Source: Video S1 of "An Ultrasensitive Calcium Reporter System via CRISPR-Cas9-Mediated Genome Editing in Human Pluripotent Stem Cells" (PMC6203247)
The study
The authors used CRISPR-Cas9 to insert the calcium sensor GCaMP6s at the AAVS1 locus of H9 human embryonic stem cells, differentiated them into cardiomyocytes with the GiWi protocol, and compared fluorescence with mechanical motion, with and without isoprenaline, a β-adrenoreceptor agonist.

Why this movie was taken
It is the bright-field recording of the untreated condition; a separate video shows GCaMP6s fluorescence without drug. Here there is one greyscale panel and no fluorescence, so calcium is not visible. The printed clock appears to read hours:minutes:seconds:frames at 25 frames per second, from 0 to about 7.5 s; whether playback was real time is not stated. The age of the culture and the scale are not given, and no scale bar is shown.

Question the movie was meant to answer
Without drug, is there any movement in the cell layer, and if so where, how large and with what timing?

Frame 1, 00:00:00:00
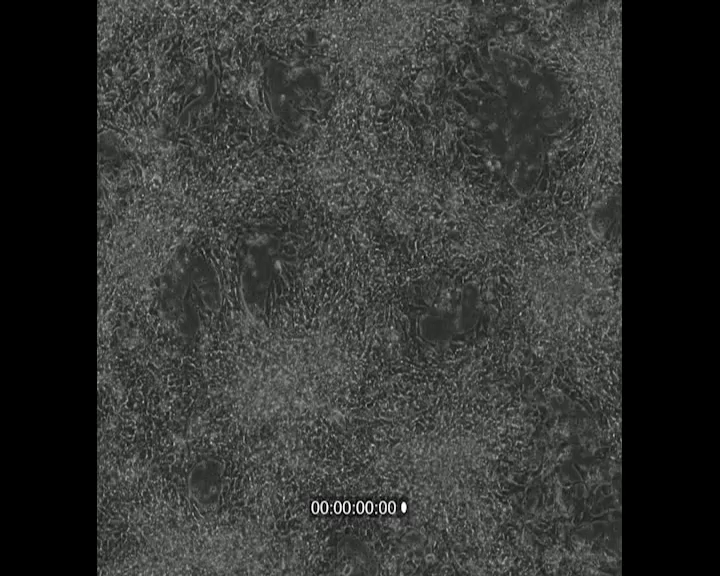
Cardiomyocytes derived from human embryonic stem cells, probably mixed with some non-muscle cells as is usual after GiWi differentiation, form a crowded, nearly continuous sheet here. In such cultures, immature myocytes often depolarise spontaneously, through pacemaker current, weak stabilising potassium current and calcium cycling from internal stores. Gap junctions pass the action potential between cells; calcium entering through L-type channels triggers further release from the sarcoplasmic reticulum, and calcium bound to troponin lets myosin pull on actin. Adhesions carry that force to neighbours, so one region's beat can drag passive cells. GCaMP6s would report the calcium step, but bright field shows only the mechanical output. The recording probes the sheet's intrinsic beating, the baseline against which isoprenaline, which raises cAMP and normally speeds the beat and relaxation, can be judged.

The cells are piled densely enough that single borders are hard to follow, and the sheet is interrupted by smooth patches that are probably cell-poor gaps or areas of very flat cells. Elongated cells curve along several patch margins, suggesting alignment with tension there. One still image cannot show whether the sheet is resting or mid-contraction, which cells are myocytes, or whether they beat at all.

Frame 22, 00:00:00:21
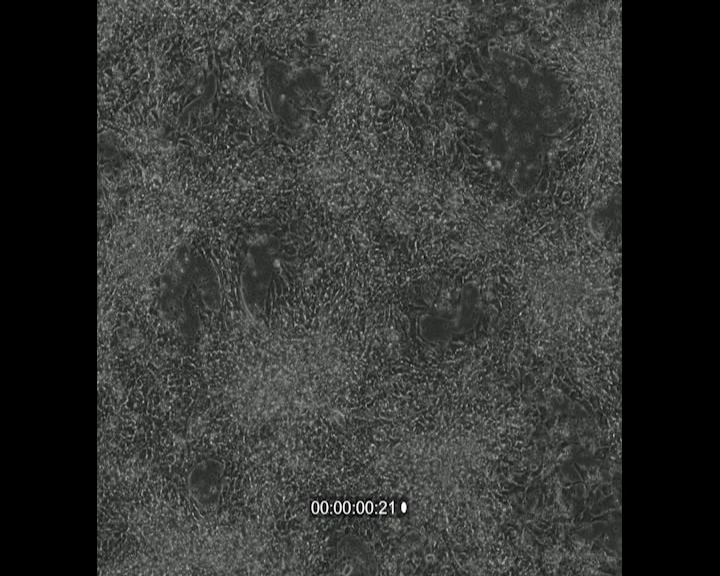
The sheet stays mechanically quiet over these 0.84 s of clock time. The dense cell areas, the margins of the smooth patches and the elongated cells beside them keep their positions, with no coordinated shortening and recoil that I can resolve. The slightly crisper texture comes without displacement, so it is more likely compression than contraction.

In other human stem-cell-derived cardiomyocyte cultures, a twitch and its relaxation usually last several hundred milliseconds, and beats often come about a second or more apart. If playback is real time, the sheet is plausibly in diastole, with cytosolic calcium low and few cross-bridges engaged while pacemaker cells drift toward threshold. The myocytes could equally be quiescent, or twitching too weakly to move this crowded, adherent layer visibly. Calcium transients without visible shortening also remain possible, so this stillness does not yet show that the untreated culture lacks a rhythm.

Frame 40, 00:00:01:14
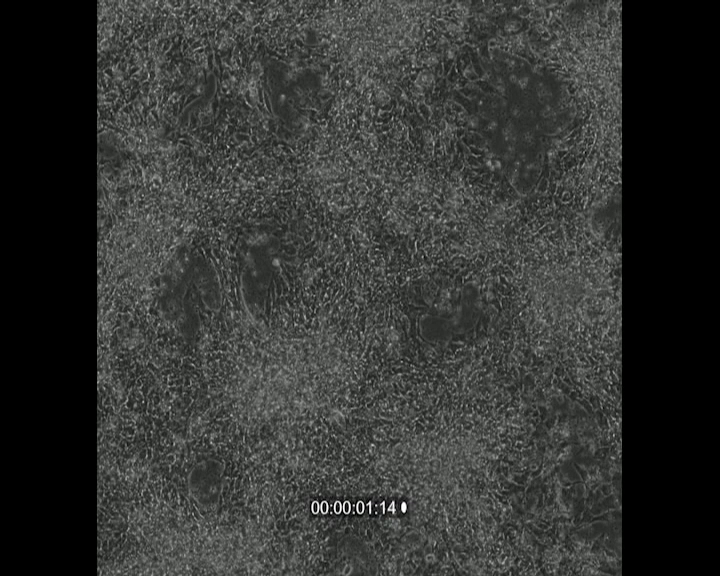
The sheet still produces no visible beat, so any active myocytes are not generating enough synchronous cross-bridge force to shift their neighbours. Over this further 0.72 s of clock time, the margins of the smooth patches and the elongated cells along them keep their positions, and no part of the layer shortens and then recoils. The one exception is the bright rounded cell in the right-hand paired patch, which slides about a third of its own width one way while the rim beside it stays put. It is probably loosely attached and carried by slow flow of the medium, not pulled by a contraction.

The quiet now spans about 1.6 s of clock time. If playback is real time, this weakens the idea of a fast rhythm with large twitches: a visibly beating sheet would need a cycle longer than this, below roughly 40 beats per minute. That slow a rate is still seen in other untreated stem-cell-derived cardiomyocytes, where pacemaker depolarisation can be slow without β-adrenergic drive. A long diastole therefore remains possible, as do electrical quiescence and calcium transients too weak, or too heavily loaded by surrounding cells, to move the layer.

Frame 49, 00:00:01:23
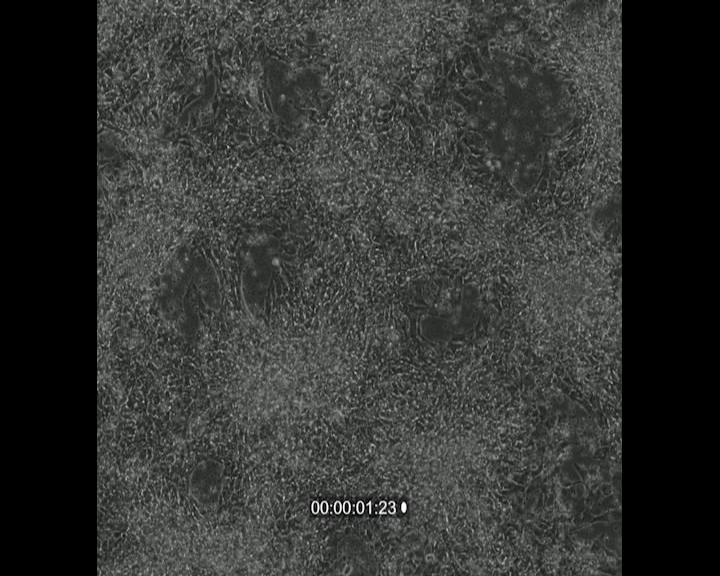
Myocytes across the sheet begin to contract together at the end of this interval. The layer rests until clock 01:20; at 01:21 about half of it shifts at once, and by 01:23 two thirds of it has moved. The dense cells below the paired smooth patches are drawn toward the left-hand patch, those above the pair move toward it, and the crowded cells beside the largest smooth patch pull away from its rim. The inside of that patch stays still, and regions move in different directions, so this is tissue shortening and not a shift of the dish.

The movement is small, at most about a sixth of the width of the bright rounded cell in the right-hand paired patch. Near-simultaneous onset is what gap-junction coupling would give: an action potential crosses the sheet, calcium enters and triggers store release, and calcium-bound troponin lets myosin pull almost everywhere together. The rest before it lasted at least 1.8 s, if playback is real time.

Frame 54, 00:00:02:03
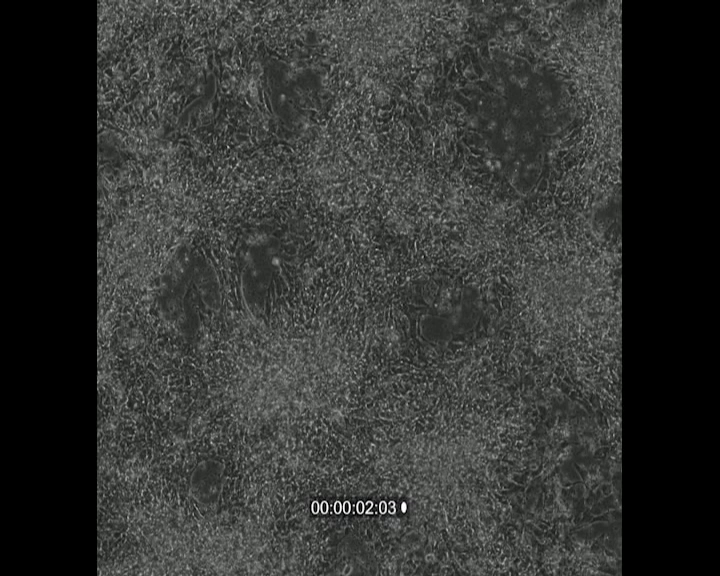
The sheet completes its shortening and reaches a plateau by clock 02:01, about 0.2 s after onset. The dense cells above the paired patches and beside the largest smooth patch have now travelled a fifth to a quarter of the bright rounded cell's width. The upper edge of the thinner lower-right region is drawn toward the dense cells above it, which move down to meet it, so the thinner cells are being pulled by contracting neighbours.

Force is not balanced evenly. The dense cells below the paired patches, which moved early, have already slid most of the way back while other areas hold their shortening. Stronger or later-peaking neighbours are probably stretching them. In human stem-cell-derived monolayers on rigid dishes, contraction is often multiphasic like this although the action potential is uniform, and a model explains it by cells with larger calcium rises shortening while weaker neighbours lengthen [PMC9299844]. Bright field cannot show whether calcium differs between these areas.

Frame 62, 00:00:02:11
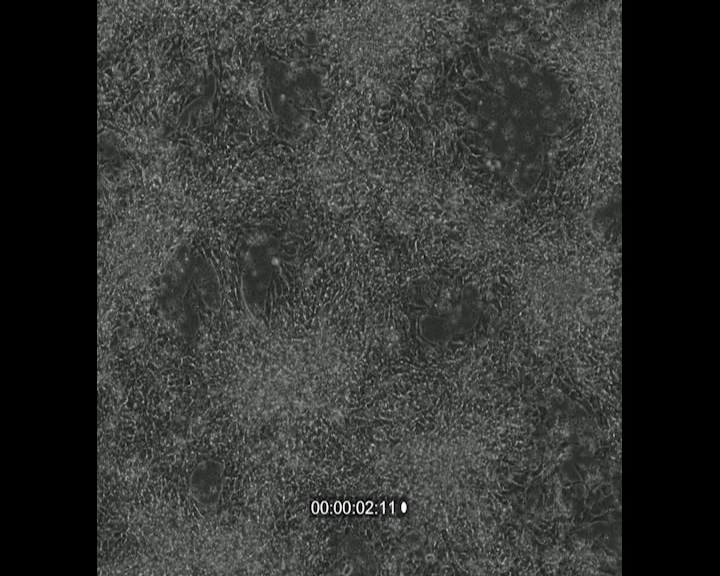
The sheet holds its contraction until clock 02:08 and then relaxes fast. From 02:09 the dense cells above the paired patches and beside the largest smooth patch run back, and by 02:11 they are almost at their resting positions. The upper edge of the thinner lower-right region recoils with them, so the pull on it has been released. The rim of the central smooth patch and the cells between the pair and the small oval lag slightly behind.

Relaxation this quick, within about 0.15 s if playback is real time, probably reflects calcium being pumped back into the stores and out by sodium-calcium exchange, so that troponin shuts off cross-bridges and stretched neighbours and adhesions spring back. The shortening lasted about half a second at half height. Comparable monolayers on glass gave roughly 0.3 to 0.4 s [PMC9299844], so this beat is somewhat prolonged, perhaps through a long action potential, though playback speed and coarse sampling limit the comparison.

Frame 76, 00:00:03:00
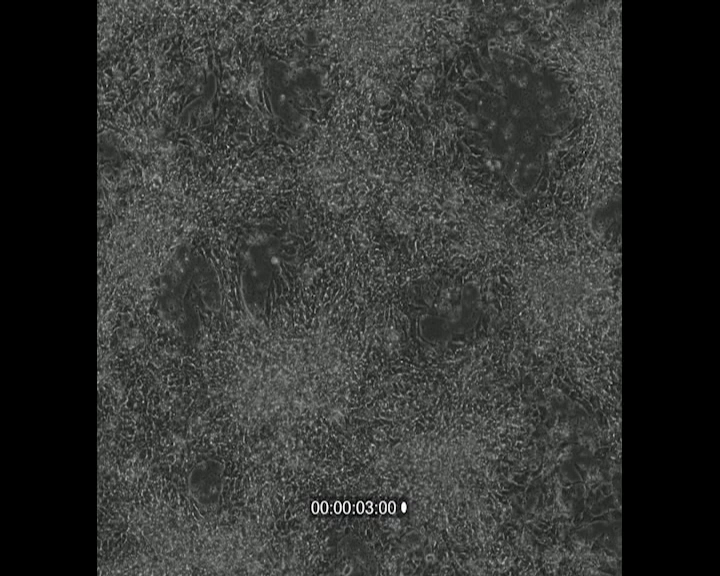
The sheet finishes relaxing and returns to rest in this interval. A last small recoil, slowest at the rim of the central smooth patch and in the dense cells to its left, fades by about clock 02:19, after which no region moves as tissue. This slow tail after the fast relaxation would fit residual cross-bridges detaching and the elastic layer settling as cytosolic calcium falls the rest of the way.

The layer returns to within a small fraction of its starting position, so the movement just completed was a reversible beat and not migration or a shift of the dish. The bright rounded cell in the right-hand paired patch behaves differently: it keeps sliding one way and does not step with the contraction or its release. The myocytes are now in diastole, with troponin holding most cross-bridges off while pacemaker current and store calcium cycling probably begin to drift the membrane toward threshold again.

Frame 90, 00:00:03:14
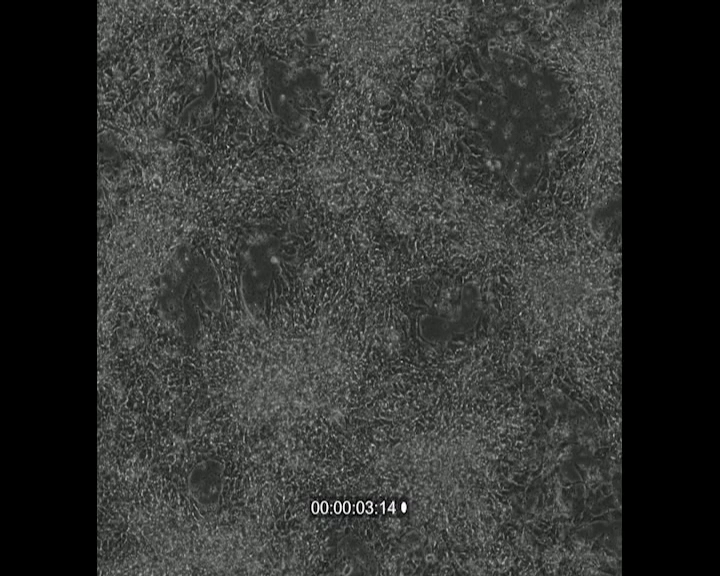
The sheet stays in diastole over this further 0.56 s of clock time. The rim of the central smooth patch, the dense cells below it and the branching cells of the thinner lower-right region keep their spacing throughout, with no rapid shortening followed by relaxation. The fine texture between them flickers without a shared direction, so it gives no sign of cells pulling on one another.

About 1.7 s have now passed since the last contraction began. Because that contraction involved the whole sheet, this stillness is best read as the pause of a slow rhythm and not as electrical silence. In immature stem-cell-derived myocytes generally, weak stabilising potassium current lets pacemaker current and sodium-calcium exchange depolarise the membrane slowly between beats, while the stores refill. Without β-adrenergic drive that slope is expected to be shallow, which would lengthen the pause. Bright field cannot show the membrane or calcium changes themselves.

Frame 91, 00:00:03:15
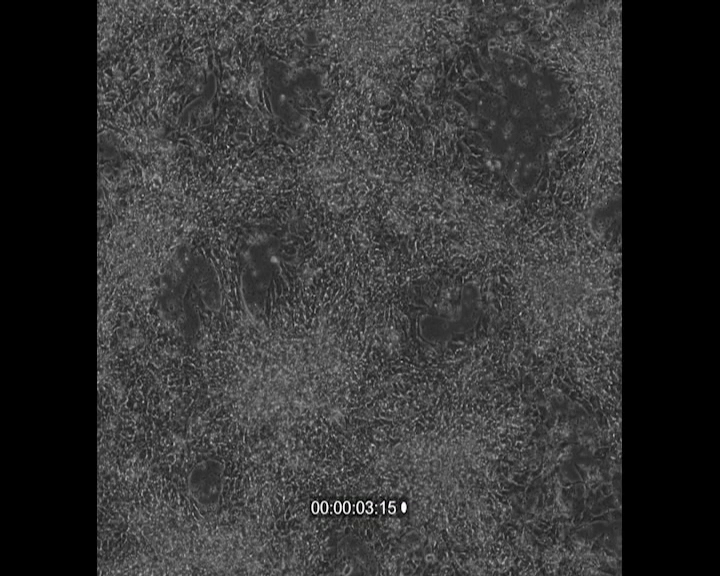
The sheet shows no contraction starting in this single 0.04 s clock step and remains in diastole. The rim of the central smooth patch, the dense cells beneath it and the branching cells of the thinner lower-right region keep their spacing. The whole image changes slightly in tone and texture here without any shared movement, which is an encoding change and not cells pulling on one another.

The step is too short to say anything about rhythm. In stem-cell-derived cardiomyocytes generally, shortening lags the action potential by tens of milliseconds while calcium enters, triggers store release and binds troponin, so cells that had only just fired could still look at rest. When this sheet last contracted, however, about half of it shifted within one clock step, so a beat already under way would probably be visible. The frames place the myocytes between beats.

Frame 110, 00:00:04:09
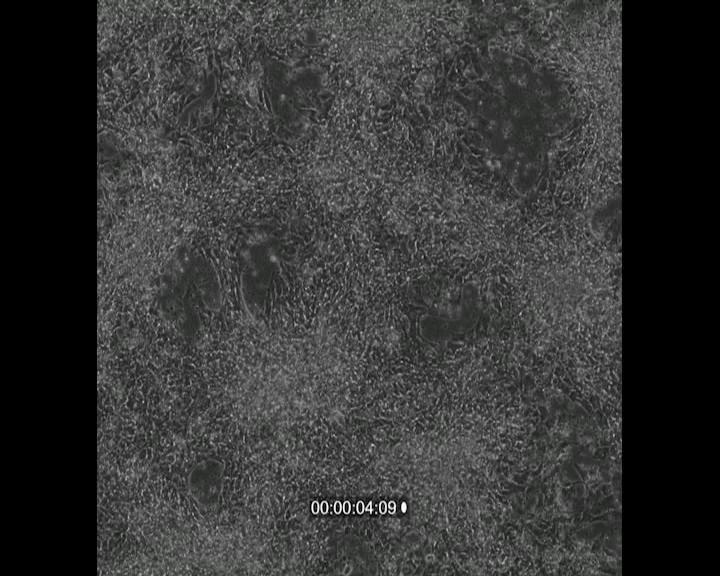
The sheet remains in diastole over this 0.72 s of clock time. Followed through the interval, the rim of the central smooth patch, the dense layer below it and the branching cells of the thinner lower-right region neither draw together nor recoil, and small differences in fine texture come and go without a shared direction.

About 2.5 s now separate this moment from the start of the last contraction, so if playback is real time and the rhythm is regular, the rate is below roughly 24 per minute. The bright rounded cell in the right-hand paired patch moves on by about a quarter of its width while its rim stays still. Its movement during complete mechanical rest shows that it does not need the beat to drive it; slow flow of the medium past a loosely attached cell is the likeliest cause, though active crawling cannot be excluded. The adherent myocytes do not share it, as firm anchorage would predict.

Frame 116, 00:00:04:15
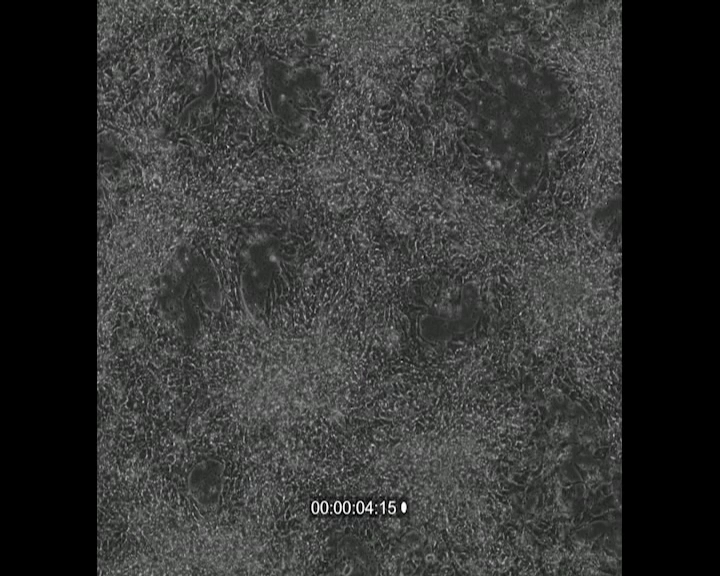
The sheet stays mechanically at rest over this further 0.24 s of clock time, with no sign that myocytes have begun to shorten together. The rim of the central smooth patch, the dense cells below it and the branching cells of the thinner lower-right region keep their spacing at each step. The small texture differences in the dense layer reverse from moment to moment and share no direction, whereas this sheet's contraction built in consistent directions within about 0.1 s.

The diastole has therefore simply lengthened. If playback is real time, 0.24 s would have covered the whole rise of a beat like the last one, so none began early in this interval. Pacemaker depolarisation is probably still below threshold, with cytosolic calcium low and the stores already refilled. Which cells set the pace cannot be told here, because a resting sheet gives no mechanical clue to its pacemaker.

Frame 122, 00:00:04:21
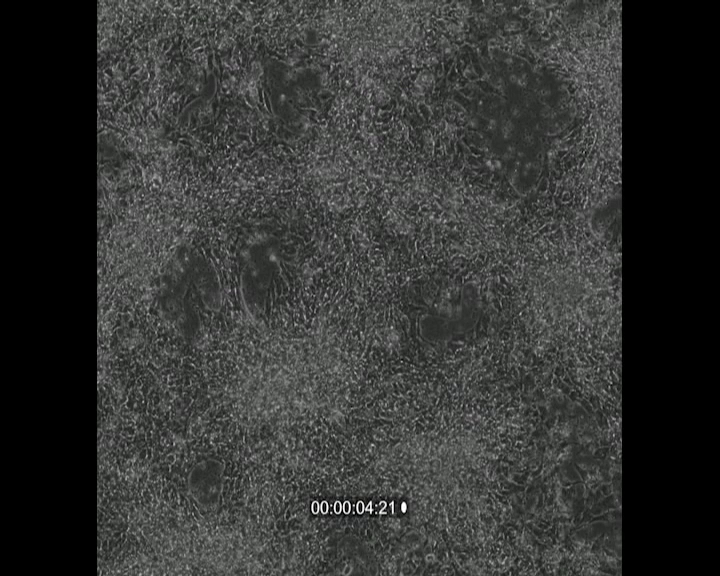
The sheet still shows no contraction over this further 0.24 s of clock time and remains in diastole. The rim of the central smooth patch, the dense cells below it and the branching cells of the thinner lower-right region keep their spacing at every step, and the fine-texture differences never build in one direction as myocyte shortening would.

The thinner region helps explain how force spreads here. During the last contraction only its upper edge was drawn toward the dense cells, while its interior hardly moved. Its cells look flat and spread, so they are probably firmly anchored to the dish and take up a neighbour's pull within a short distance, as passive non-muscle cells would; weak contraction of their own cannot be excluded. Now that the edge is back in place and still, the neighbouring myocytes are not producing noticeable extra tension. About 3 s have passed since that contraction began.

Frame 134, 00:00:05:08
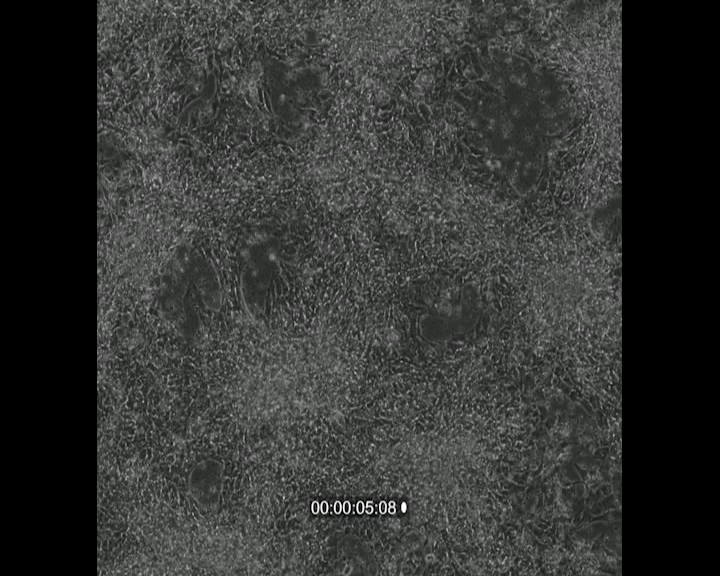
The sheet ends its long diastole and starts a second beat in the last step of this interval. It stays still until clock 05:07; at 05:08 nearly half of it shifts at once, earliest in the dense cells above and below the paired smooth patches and along the upper part of the layer, while the lower-right region has scarcely begun. The pacemaker cells have evidently reached threshold, and coupling has carried the action potential across the sheet.

This onset comes 3.5 s after the previous one, so if playback is real time the sheet beats at about 17 per minute. That is slow but not extraordinary: one human stem-cell-derived co-culture without extra pacemaker channels beat 4 times in 15 s [PMC8973792]. Slow pacemaker depolarisation without β-adrenergic drive would explain the long pause. Two beats give only one interval, so regularity cannot be judged.

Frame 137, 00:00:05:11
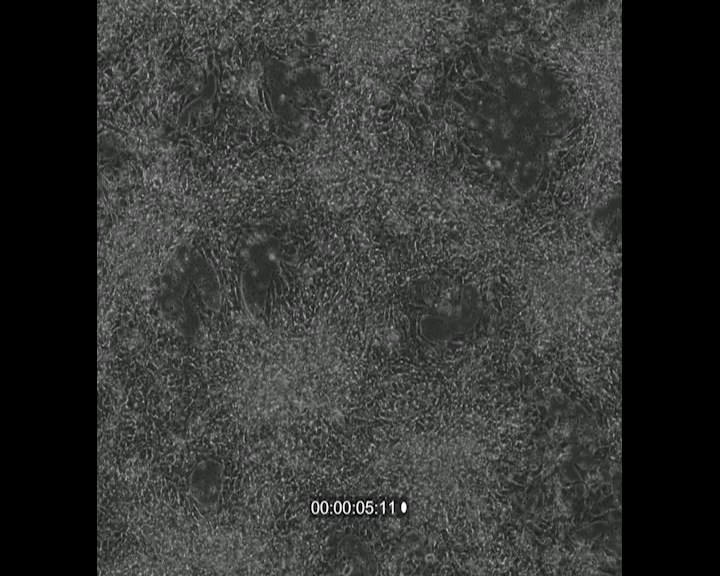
The myocytes shorten together through this 0.12 s of clock time, on the rising phase of the second beat. The dense cells above the paired patches and beside the largest smooth patch gain most of their travel, and the cells below the pair are drawn toward the left-hand patch as they were at the start of the first beat. The inside of the largest patch stays still while its rim is pulled, so that patch is passive.

The same areas move in the same directions as before, which points to fixed mechanics: the arrangement of myocytes, anchorage and neighbours decides where shortening shows. If playback is real time, the rise takes about 0.2 s, consistent with calcium entry, store release and cross-bridge recruitment. No travelling wave is clear. In human stem-cell-derived sheets generally, excitation conducts at centimetres per second, so it could cross a small field within the time between distinct images.

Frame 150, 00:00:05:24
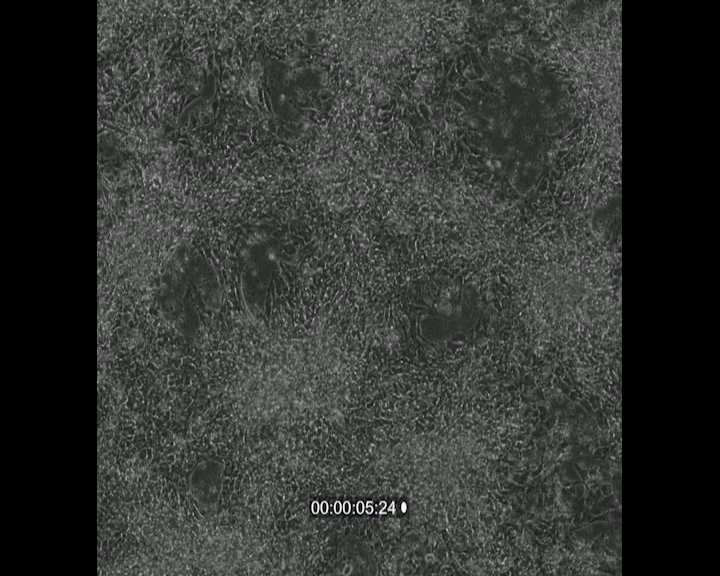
The sheet reaches the plateau of its second beat, holds it to about clock 05:20, and relaxes by 05:24. The dense cells beside the largest smooth patch and the upper edge of the thinner lower-right region are displaced as far as in the first beat and then recoil. The dense cells below the paired patches again move early and slide back while their neighbours still hold, so the internal stretching is a repeatable feature of the layer.

The map of movement closely matches the first beat, which excludes random flicker and argues that the same cells contract with similar force each time. From onset to near-complete relaxation the beat takes about 0.6 s, if playback is real time. Calcium re-uptake into the stores and its extrusion would then switch off the cross-bridges and let the stretched parts return. The dense layer converges locally by roughly one per cent, a small strain that fits adherent, immature myocytes on a stiff dish.

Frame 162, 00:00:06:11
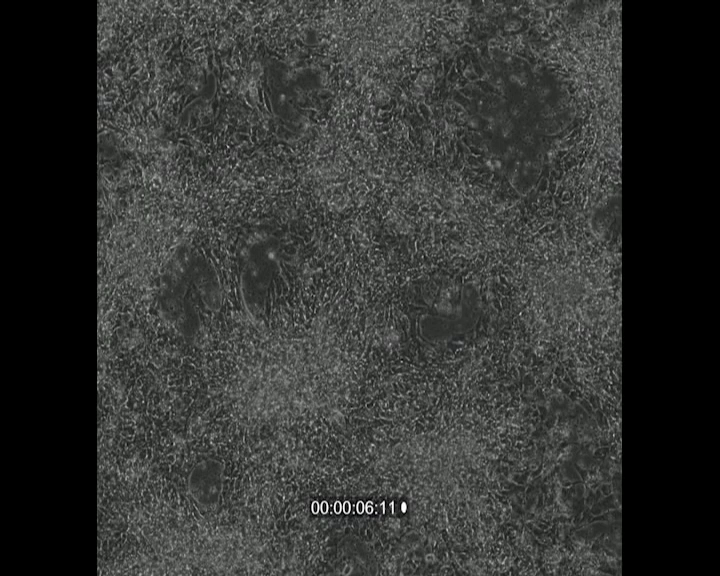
The sheet loses the last residue of its second contraction and settles into diastole over this further 0.48 s of clock time. The rim of the central smooth patch, where recoil is slowest, drifts back to its resting position over the first few tenths of a second. The dense cells between the paired patches and the small oval, and the elongated cells at the patch edges, then keep their spacing.

After both beats the layer returns to nearly the same place, so the myocytes do work against elastic neighbours and adhesions without rearranging the sheet. The slow tail would fit a few cross-bridges still detaching as calcium falls. Two beats 3.5 s apart, each occupying about 0.6 s, leave the sheet mechanically at rest for more than four-fifths of the cycle, if playback is real time. Such a long diastole gives the stores ample time to refill, which may help the two contractions to be so alike.

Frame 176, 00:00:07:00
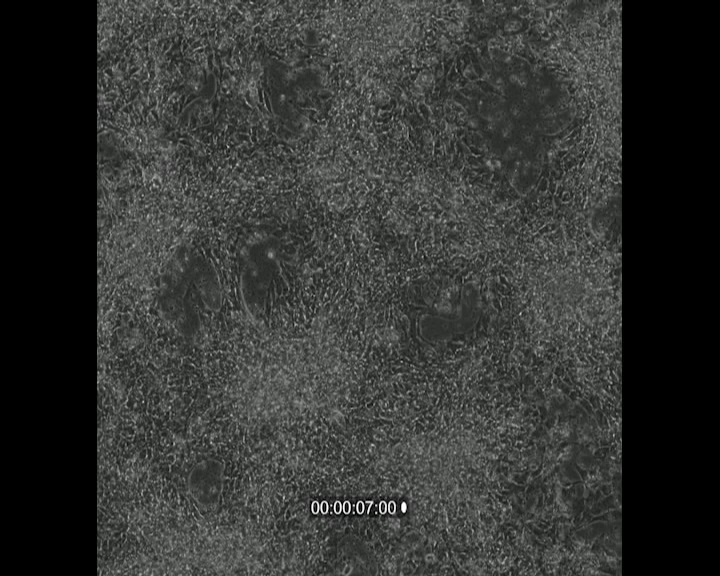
The sheet stays in diastole over this 0.56 s of clock time. The dense layer below the central smooth patch and the branching cells of the thinner lower-right region keep their spacing, with no directional shortening or recoil. The bright rounded cell in the right-hand paired patch continues its one-way slide while the patch rim stays still, so it is not being tugged by contraction.

A few other bright specks, at patches elsewhere in the sheet, creep the same way at their own slower paces. A shared direction in separate places points to slow flow of the medium carrying loosely attached or dying cells and debris, with speed set by how firmly each is held; independent crawling would not be expected to line up. The anchored myocytes are unmoved, with calcium presumably low, while the next pacemaker depolarisation builds. About 1.7 s have passed since the second beat began.

